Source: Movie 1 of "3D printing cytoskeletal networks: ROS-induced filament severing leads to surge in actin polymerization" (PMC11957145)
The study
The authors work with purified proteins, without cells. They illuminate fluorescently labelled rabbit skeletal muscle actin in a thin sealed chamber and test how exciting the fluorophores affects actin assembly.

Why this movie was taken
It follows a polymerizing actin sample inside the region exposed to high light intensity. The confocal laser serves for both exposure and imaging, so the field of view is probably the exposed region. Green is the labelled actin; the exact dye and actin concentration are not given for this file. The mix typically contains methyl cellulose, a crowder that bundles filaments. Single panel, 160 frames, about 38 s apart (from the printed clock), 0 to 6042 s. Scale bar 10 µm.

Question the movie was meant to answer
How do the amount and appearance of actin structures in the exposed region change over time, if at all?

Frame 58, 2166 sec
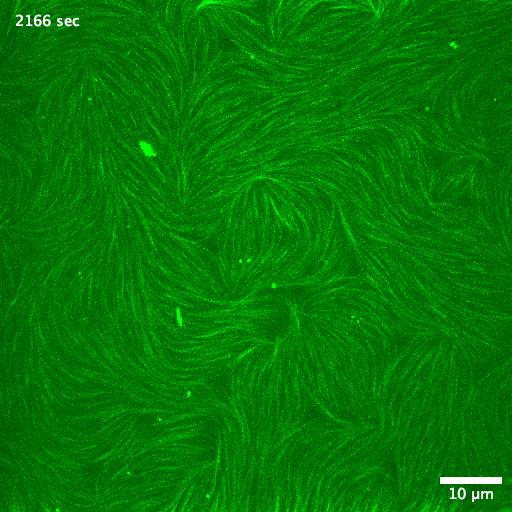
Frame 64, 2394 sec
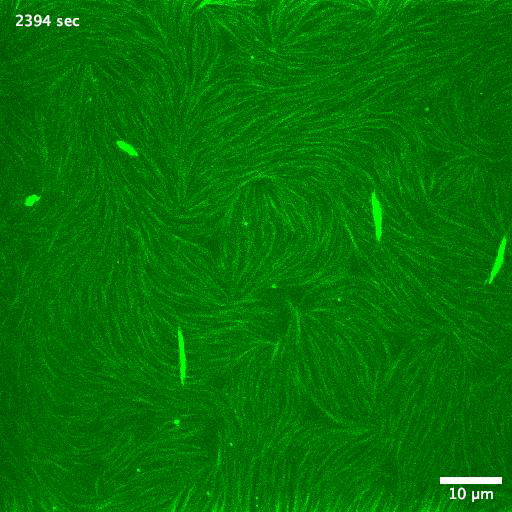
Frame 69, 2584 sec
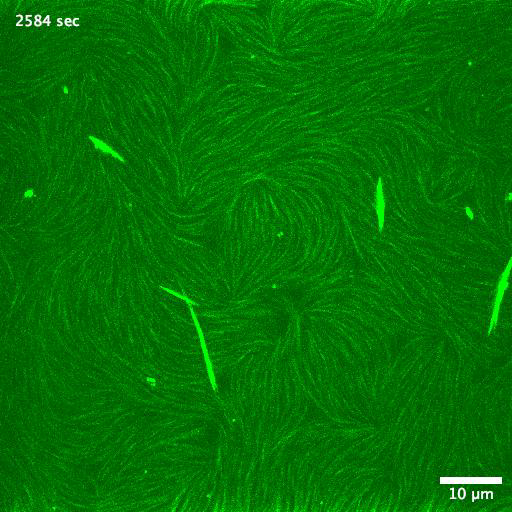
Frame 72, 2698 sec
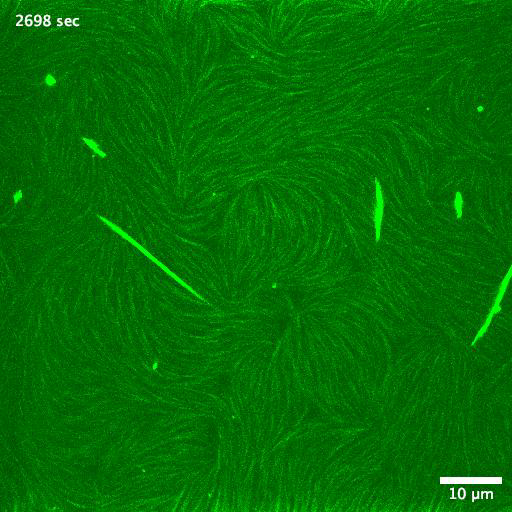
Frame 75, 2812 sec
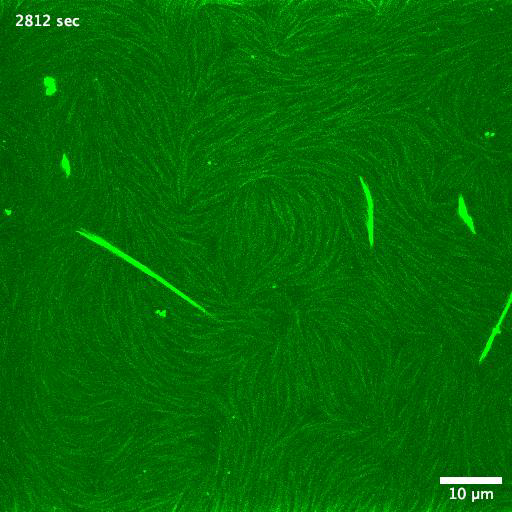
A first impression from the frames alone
Dense spindles arise and lengthen just as the fine layer begins to fade. The layer peaks around 1862 to 1900 s. Spindles appear from about 2166 s and lengthen while it weakens, and several outlast it. Light damage might shorten filaments, freeing them from the entangled layer so that crowding can pack them into tactoid-like spindles. Alternatively, spindles use actin released from the layer, or form elsewhere and settle into view. A transient, damage-driven bundling stage before disassembly would be unexpected. The order of events is seen; the link is a guess.

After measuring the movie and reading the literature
Dense actin spindles appear over a fading layer
In one strongly lit actin sample, about 15 mobile dense bundles appear while a fixed layer of finer bundles fades: 7 enlarge from specks and at least 4 show up almost full length, as if from another depth, and nothing tested shows that light damage or the fading layer makes them.

The tests that would settle the cause (z-stacks, an unexposed field, filament lengths, a light-dose series) cannot be run on these files. What follows is what is seen in one movie.

Two kinds of actin structure share the field. A fixed, swirled layer of fine bundles thickens until about 1900 s and then fades. Over it, dense spindles drift and turn while the layer moves by no more than about one pixel. Spindle area rises after the layer's maximum, peaks near 2736 s and has nearly gone by 3650 s. So the order of events is broadly as the first reader said.

Two corrections matter. The first dense body is present at 1862 s, about 300 s before the stated onset. And it appears in the same frame as an abrupt brightening of the whole image, 12.5 grey levels against a usual 0.8, which bright static specks do not share. A focus change or an unrecorded pause fits this better than gain. The sharp peak should not be read as biology, although a slower turnover remains.

Of 15 bodies followed by eye, 7 enlarge from specks or short bodies in view, 4 appear nearly full length within a frame or two, 2 are at an edge and 2 are unclear. Three of the four soon vanish again. Bundles therefore do pass in and out of the plane, but local growth is also real or closely mimicked. One X of two bodies clearly became one spindle; a second, end-to-end merge is probable.

The proposed link to the layer is not shown. Across nine objects there is no net alignment with the layer, mean cos 2θ 0.05 against a random spread of 0.24, though two are stably aligned and one setting gives three within 5 degrees, more than chance. Spindles hold at most about 5% of in-plane layer signal, a lower bound because cores saturate. Surroundings are about 13% dimmer than far areas, but flat out to 8 µm, so no halo is resolved.

Ordinary bundling by methyl cellulose explains the spindles without a special damage stage, but this too is inference. The paper shows them at 41 and 49 min in Fig. S3a without comment. Fig. S20b reports short, thick bundles in the dark after light-driven disassembly, while S20a argues that severing can prevent bundling. Neither of two other movies repeats the sequence, and neither is a fair test.

Judgement: a real sequence in one sample, onset mis-timed, cause undecided, a modest detail of known bundling.

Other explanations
1. First reader's view: light shortens filaments, frees them from the layer, and crowding packs them into tactoid-like spindles (about 20%). FOR: layer falls as spindle area rises; blunt spindles and X-to-single merging in 1 clear case look liquid-crystal-like; 7 of 15 grow from specks in view; Fig. S20b reports short, thick bundles after light-driven disassembly. AGAINST: length and dose unmeasured; no net alignment, although free bodies could turn after forming; S20b's bundles come after 10 min in the dark; the authors read S20a as filaments too short to bundle; media-4 spindles form with no layer.

2. Spindles fed by actin lost from the layer (about 10%). FOR: timing. AGAINST: spindle excess is at most 4.6% of in-plane layer signal, a lower bound because of saturation; no depletion gradient, rings from 0.6 to 8 µm all at 0.87-0.89 of the far value. That deficit (random-mask control 1.00, SD 0.06) goes somewhat the rival's way, but it is flat and fits regional fading. Fast diffusion could hide a halo.

3. Focus step or unrecorded pause (about 80% for the sharp peak and the sudden first body; about 10% for the finding as a whole). FOR: uniform 12.5-unit jump, flat puncta, body A in that same frame. Dark intervals raise F-actin in Fig. 1b, so a pause would be biologically active. AGAINST for the whole: other objects come 7 or more frames later with no further step of that size.

4. Bleaching alone explains layer fading (under 5%). Static puncta fade, so it contributes. Fig. S4 shows an empty centre in brightfield too, in another sample; only thick bundles are visible there.

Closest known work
Nearest: PMC11957145 (source, opened). Fig. S3a shows these spindles; S20b reports short thick bundles after light-driven disassembly. Left as new: that dense mobile bundles appear during light, about 0-15 min after the layer's turnover, with a count of how they appear; no new mechanism.
PMC2443286 (opened, passages): methyl cellulose alone bundles F-actin from 0.2%. Differs: no light or severing, 9.5 µM actin.
PMC9479110 (opened, passages): fascin makes short filaments into straight, discrete bundles and long ones into networks; bundling is faster for longer filaments. Differs: crosslinker, pre-set lengths.
PMC4995677 (abstract opening only): depletion makes virus rods condense into spindle-shaped nematic droplets; not actin.
PMC12783262 (abstract opening only): light cuts and heals amyloid tactoids by heating.
Seven searches found no light-driven actin tactoid stage in the openly licensed set.

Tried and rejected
Gain or laser-power rise for the frame 49-50 step: not favoured, the two brightest puncta stay flat, though puncta values are noisy. Mid-scan change: rejected, rows uniform. Repeated frames, lateral drift: rejected. Condensation in register with the layer: no net alignment, but not excluded for A and G; the median of 50 degrees in a check counts the same objects repeatedly and is not independent evidence. Local halo: none resolved, confounded by regional fading. All spindles arriving whole: rejected for the 7 that enlarge in view. All spindles growing in place: rejected, 4 of 15 appear nearly full length. The tracker loses B at frame 70 and is wrong for C before frame 64; those were judged by eye. Counts at the 45-unit threshold in frames 48-56 include bright layer strands.

